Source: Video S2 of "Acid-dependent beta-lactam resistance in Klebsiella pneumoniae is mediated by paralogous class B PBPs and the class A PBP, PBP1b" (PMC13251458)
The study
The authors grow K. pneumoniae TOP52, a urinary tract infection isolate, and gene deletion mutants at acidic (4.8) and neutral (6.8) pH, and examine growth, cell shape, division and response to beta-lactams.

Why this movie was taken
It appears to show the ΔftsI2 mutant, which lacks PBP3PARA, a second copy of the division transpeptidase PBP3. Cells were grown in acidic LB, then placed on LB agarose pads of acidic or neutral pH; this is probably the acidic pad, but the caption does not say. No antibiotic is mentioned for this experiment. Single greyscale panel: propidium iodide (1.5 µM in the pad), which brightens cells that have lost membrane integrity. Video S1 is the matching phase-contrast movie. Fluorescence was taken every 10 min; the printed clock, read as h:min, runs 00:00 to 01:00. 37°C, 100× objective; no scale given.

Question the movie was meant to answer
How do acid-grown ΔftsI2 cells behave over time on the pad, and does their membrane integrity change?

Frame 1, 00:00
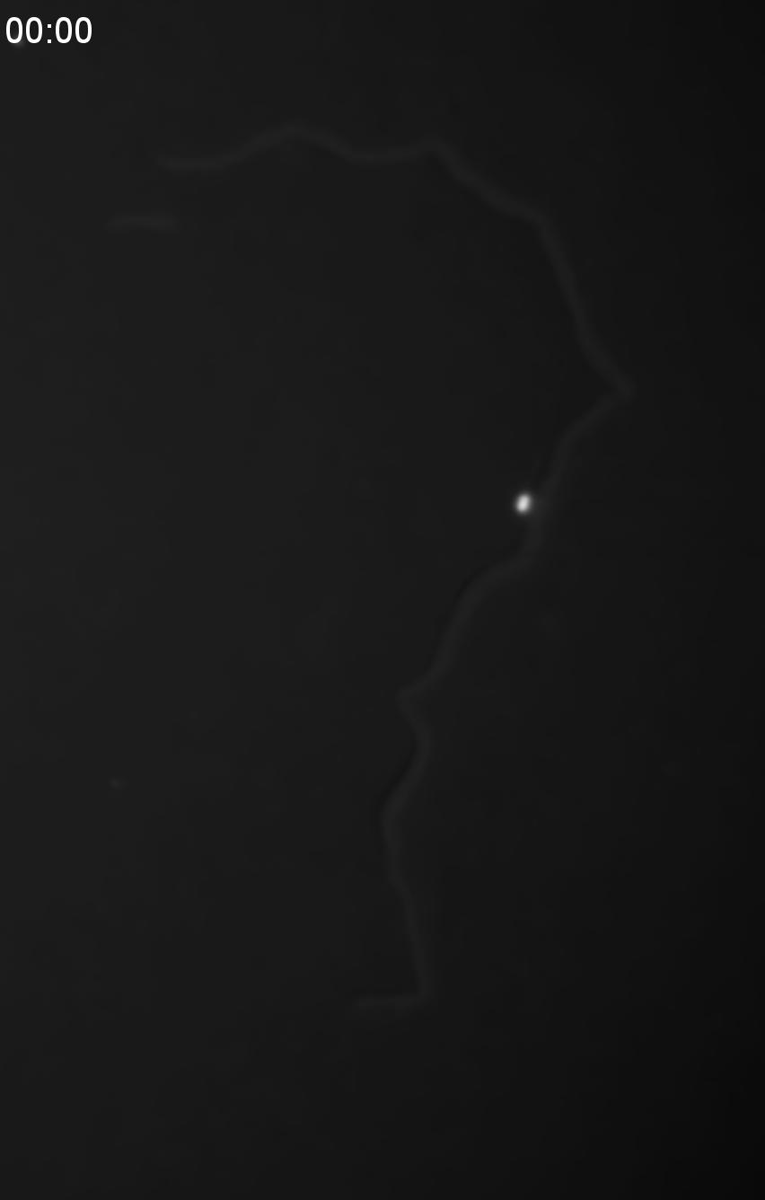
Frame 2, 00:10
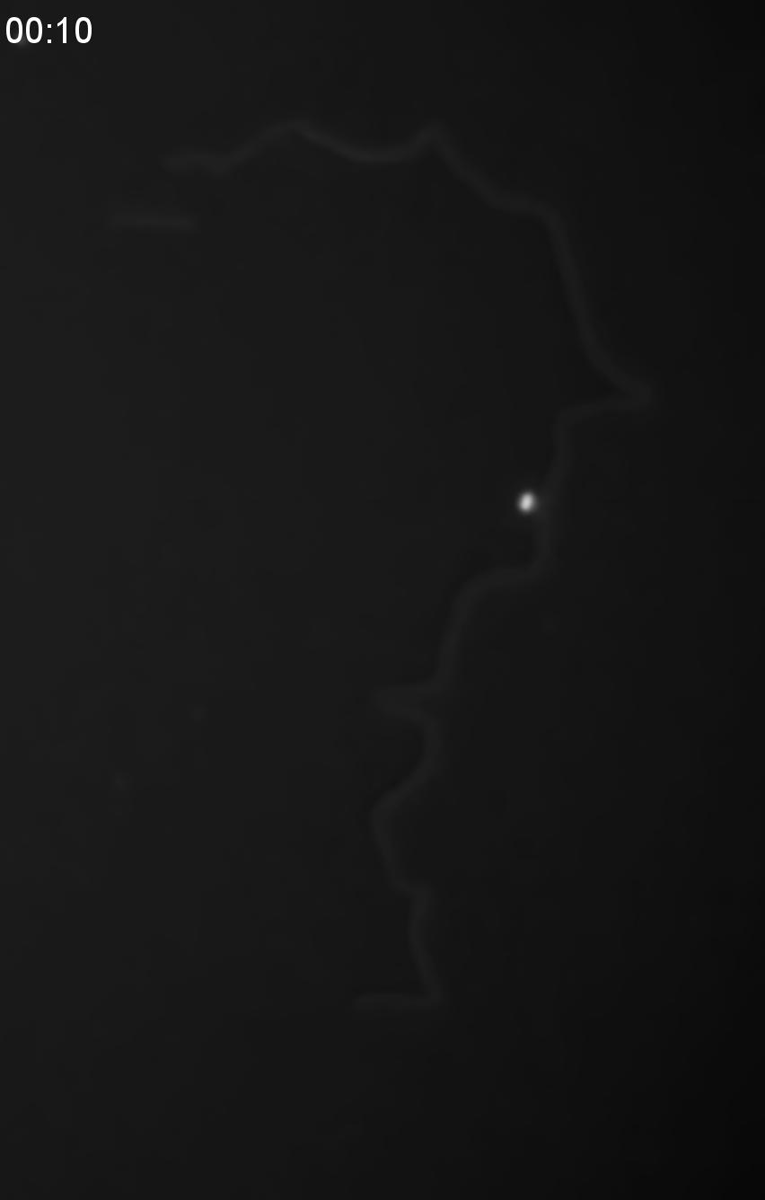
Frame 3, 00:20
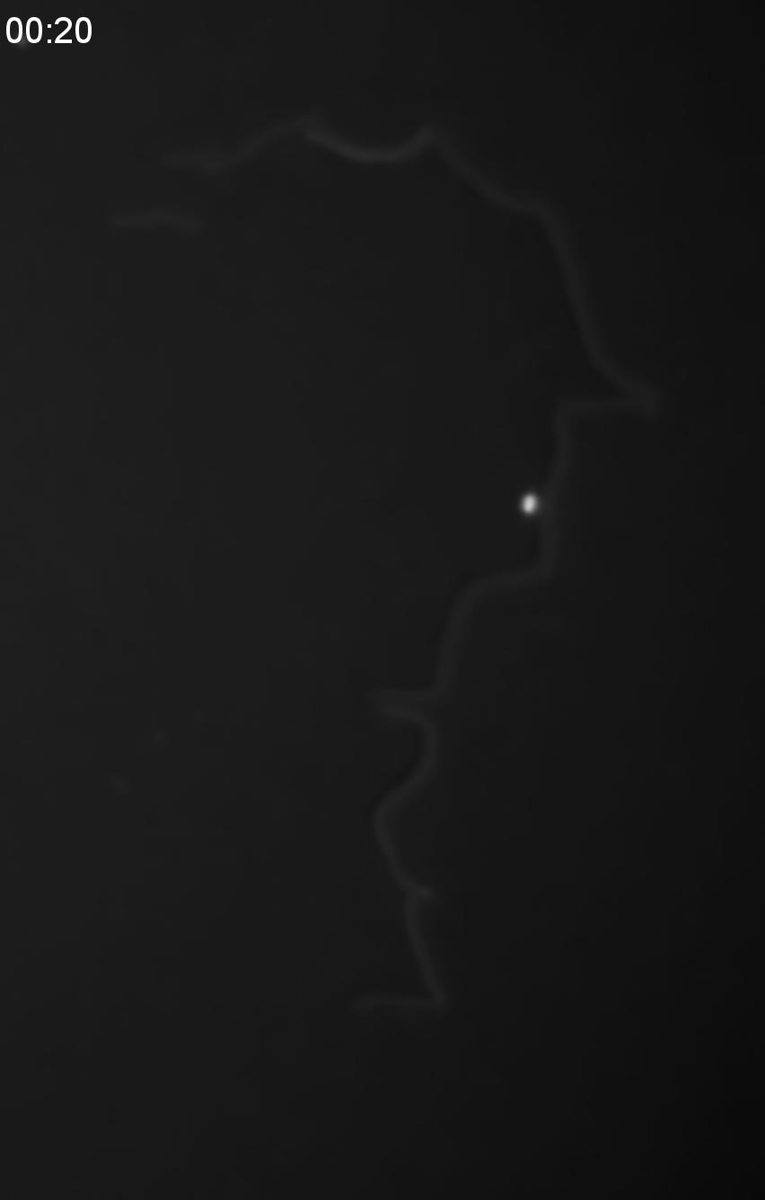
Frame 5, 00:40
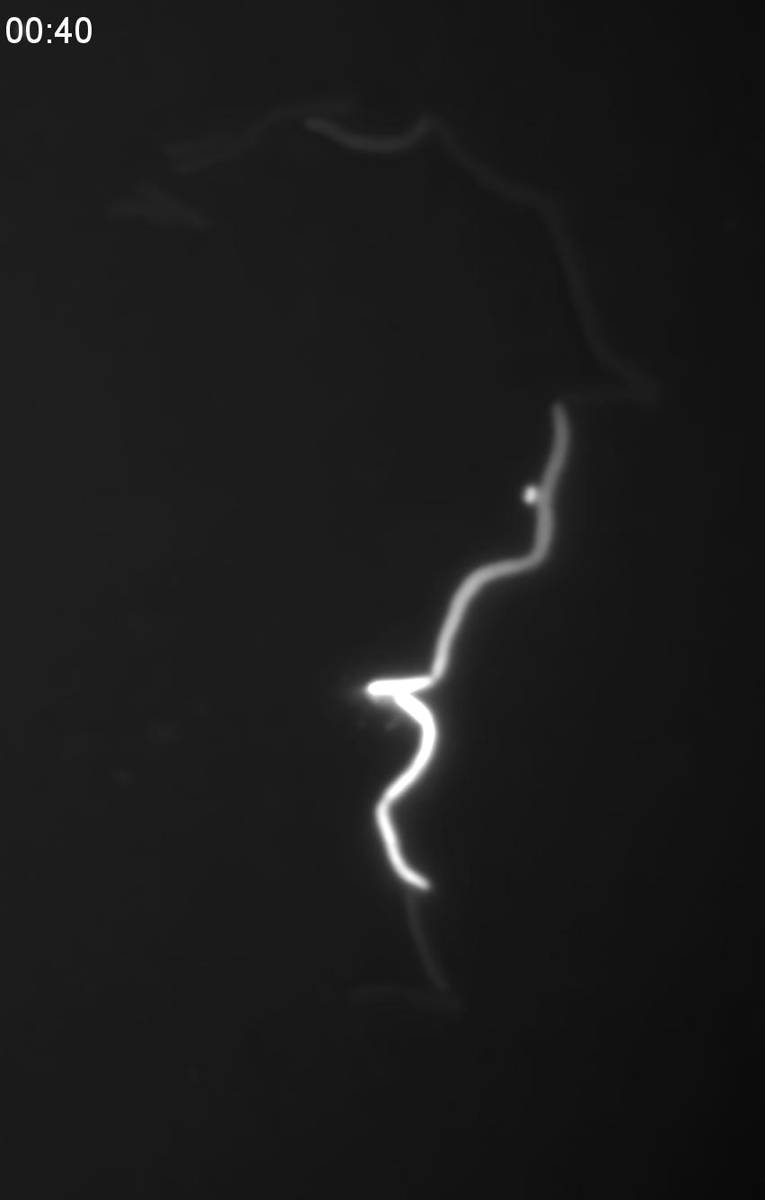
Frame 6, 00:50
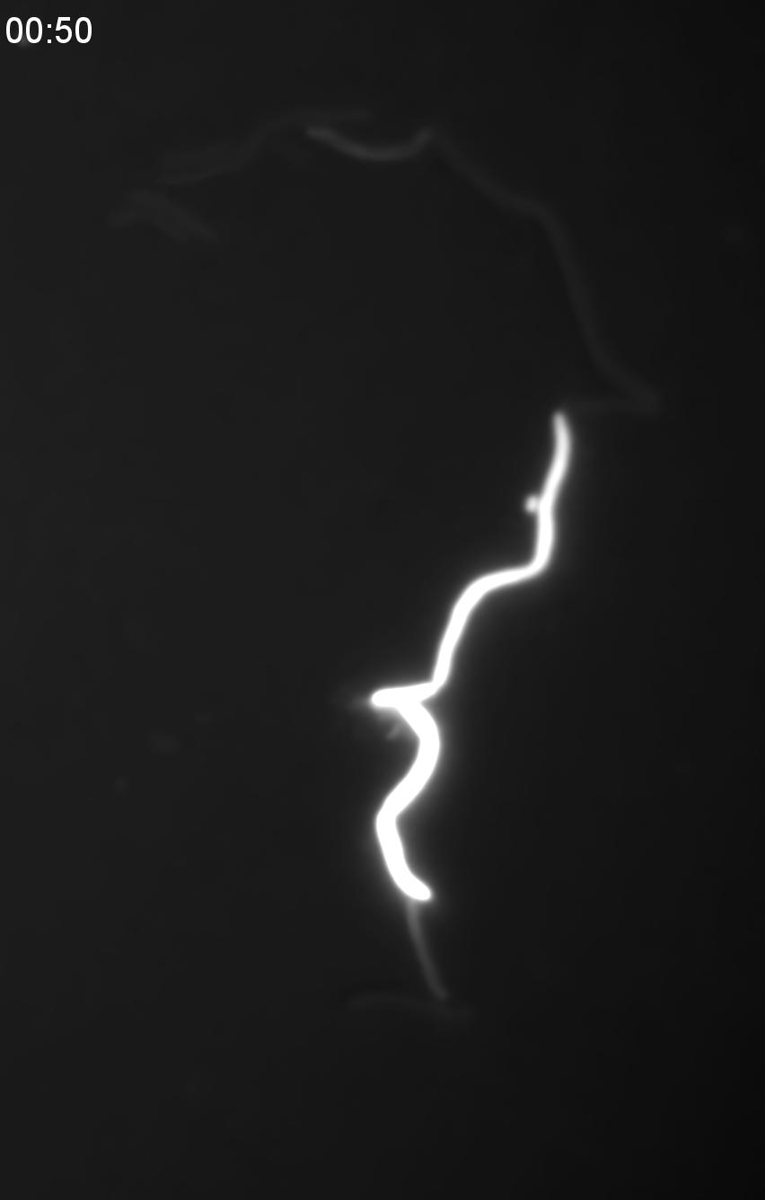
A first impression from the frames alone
Two neighbouring cells lose membrane integrity together, with dye entering from their shared polar contact. At 00:20 both cells are barely above background. At 00:40 both are propidium-positive and brightest at the fold, and the earlier note for 00:30 records entry starting there and fading inward along both cells. Phase contrast was reported to show two separate poles, so two cells failed at one place within 10 to 20 min. Independent failure would not be expected to start at the same contact. Possible causes, all inference, are an incompletely repaired septal pole left by division without PBP3PARA, a shared envelope tear as growth buckles the joint, or a last wall or outer-membrane link that ruptures when the poles are pushed apart. The background does not explain failure localised to a division site.

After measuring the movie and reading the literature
Touching bacteria leak from their facing ends
In one chain of acid-grown Klebsiella lacking a spare cell-division enzyme, two neighbouring cells shrank within minutes of each other and filled with a death dye from the ends where they touch, and a third then filled from its end facing that pair; the cause is untested.

The tests that would settle the cause are missing: wild type and complemented cells on acid pads with dye and no drug, faster imaging, and a second event. What follows is one event in one chain.

Klebsiella pneumoniae uses a second copy of the division enzyme PBP3 in acid. The paper shows that cells without it become filaments on acid pads and divide again on neutral pads. The passages read do not say where such filaments lose membrane integrity.

The reader's observation holds, and the frame missing from the still sheet shows it best. At 00:30 dye is highest at the touching ends of both cells and falls along each: 49 to 9 in the upper and 64 to about 19 in the lower, while uninvolved cells read 5-10. The brightest spot lies outside both phase outlines, probably released contents. Phase gives independent timing: the lower tip retracts from 30-32 min and the upper from about 34. They fail within about 4 min, but the lower probably leads.

A third cell then fills from its end facing the lower cell: 102 falling to 27 at 00:50, bright throughout at 01:00. Scattered light does not account for it. So 3 of 4 newly dye-positive cells filled from an end touching another of the three. The fourth brightened weakly and evenly, so contact entry is not a rule even here.

Several measurements count against a shared tear. The lower cell was static for about 15 min beforehand and the upper nearly so, and the lower and third were slightly dye-raised by 00:20. The poles had slid past each other 10-20 min earlier. Another sharp fold stayed dark, and 0 of 2 outer contacts of the trio transmitted failure by 01:00, though one had under 10 min of follow-up. A shared weak pole and a domino from the lower cell are about equally likely. Independent deaths at weak poles would match in this pair by chance in 1 of 4 cases, before timing.

On the neutral pad no new bright cells appeared, but that is one field with clipped background. Filament lysis after PBP3 inhibition is known, as is lysis at faulty septa; entry from facing ends of neighbours is what remains new. Fig. S5 itself could not be opened.

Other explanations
1) Domino: one cell fails first and its release or tension triggers the neighbour, 0.35. For: lower tip retracts about 2 min before the upper; lower loses even phase texture earlier (axis SD 14.7 at 40 min against 7.4 in upper); bottom follows later. Against: 0 of 2 outer contacts transmitted, with short follow-up for one.
2) Independent deaths of ailing filaments whose poles are weak, 0.25. For: growth had stalled in two; lower, bottom and top were slightly dye-raised by 00:20; the top cell died without a contact gradient. If each cell fails at a random pole, both poles of the pair match with chance 1 in 4, and all three with 1 in 8 (my arithmetic). Against: close timing of the pair.
3) Glow, saturation or display artefact, below 0.03. Against: unsaturated cell gradients in frame 4 run many micrometres from the blob; glow beside the third cell is weaker; phase shrinks independently.
4) One undivided cell with a kink, below 0.03. Against: separate overlapping poles by 6-10 min. A fine residual bridge cannot be excluded.
5) Light or dye stress: could add to any of these, not tested; would not by itself pick contact ends.

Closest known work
Nearest opened: PMC7082316 (passages), E. coli filaments lysing after PBP3 inhibition by cephalexin. Same: PBP3 shortage, then filament lysis. Differs: drug, and no paired entry at a contact in passages read.
PMC6760813 (passages): S. aureus clpX mutants begin daughter splitting before septum completion and lyse. Same: lysis from a faulty division site. Differs: Gram-positive coccus, incomplete septum.
PMC8372035 (passages): bulging and lysis of single E. coli in cephalexin; no bulge seen here.
PMC9111525 (passages): Tol-Pal loss, septal splitting defects and lysis under PBP inhibition; different gene.
PMC5736910 (passages): Salmonella acid PBP3 paralogue in division; no contact-site death in passages read.
PMC10865782 (abstract only): phage lambda lysis at a pole; different cause.
Left as new: near-together dye entry in two neighbours from facing ends, in one untreated chain. Not found in the titles and openings from checks.

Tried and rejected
First dye profiles followed shortest paths that cut across background for the upper and right cells, and a first waypoint set missed the right and top cells; discarded and retraced with dark-axis checks. Frame 1 traces for all but the top cell left the cells and are not used. Lower-tip length from 38 min jumped to the other cell and lengths before about 12 min are unreliable; neither used. 'Simultaneous within 2 min' was dropped: the lower cell leads. Glow was tested for the third cell and does not explain its gradient. Fig. S5 could not be opened.

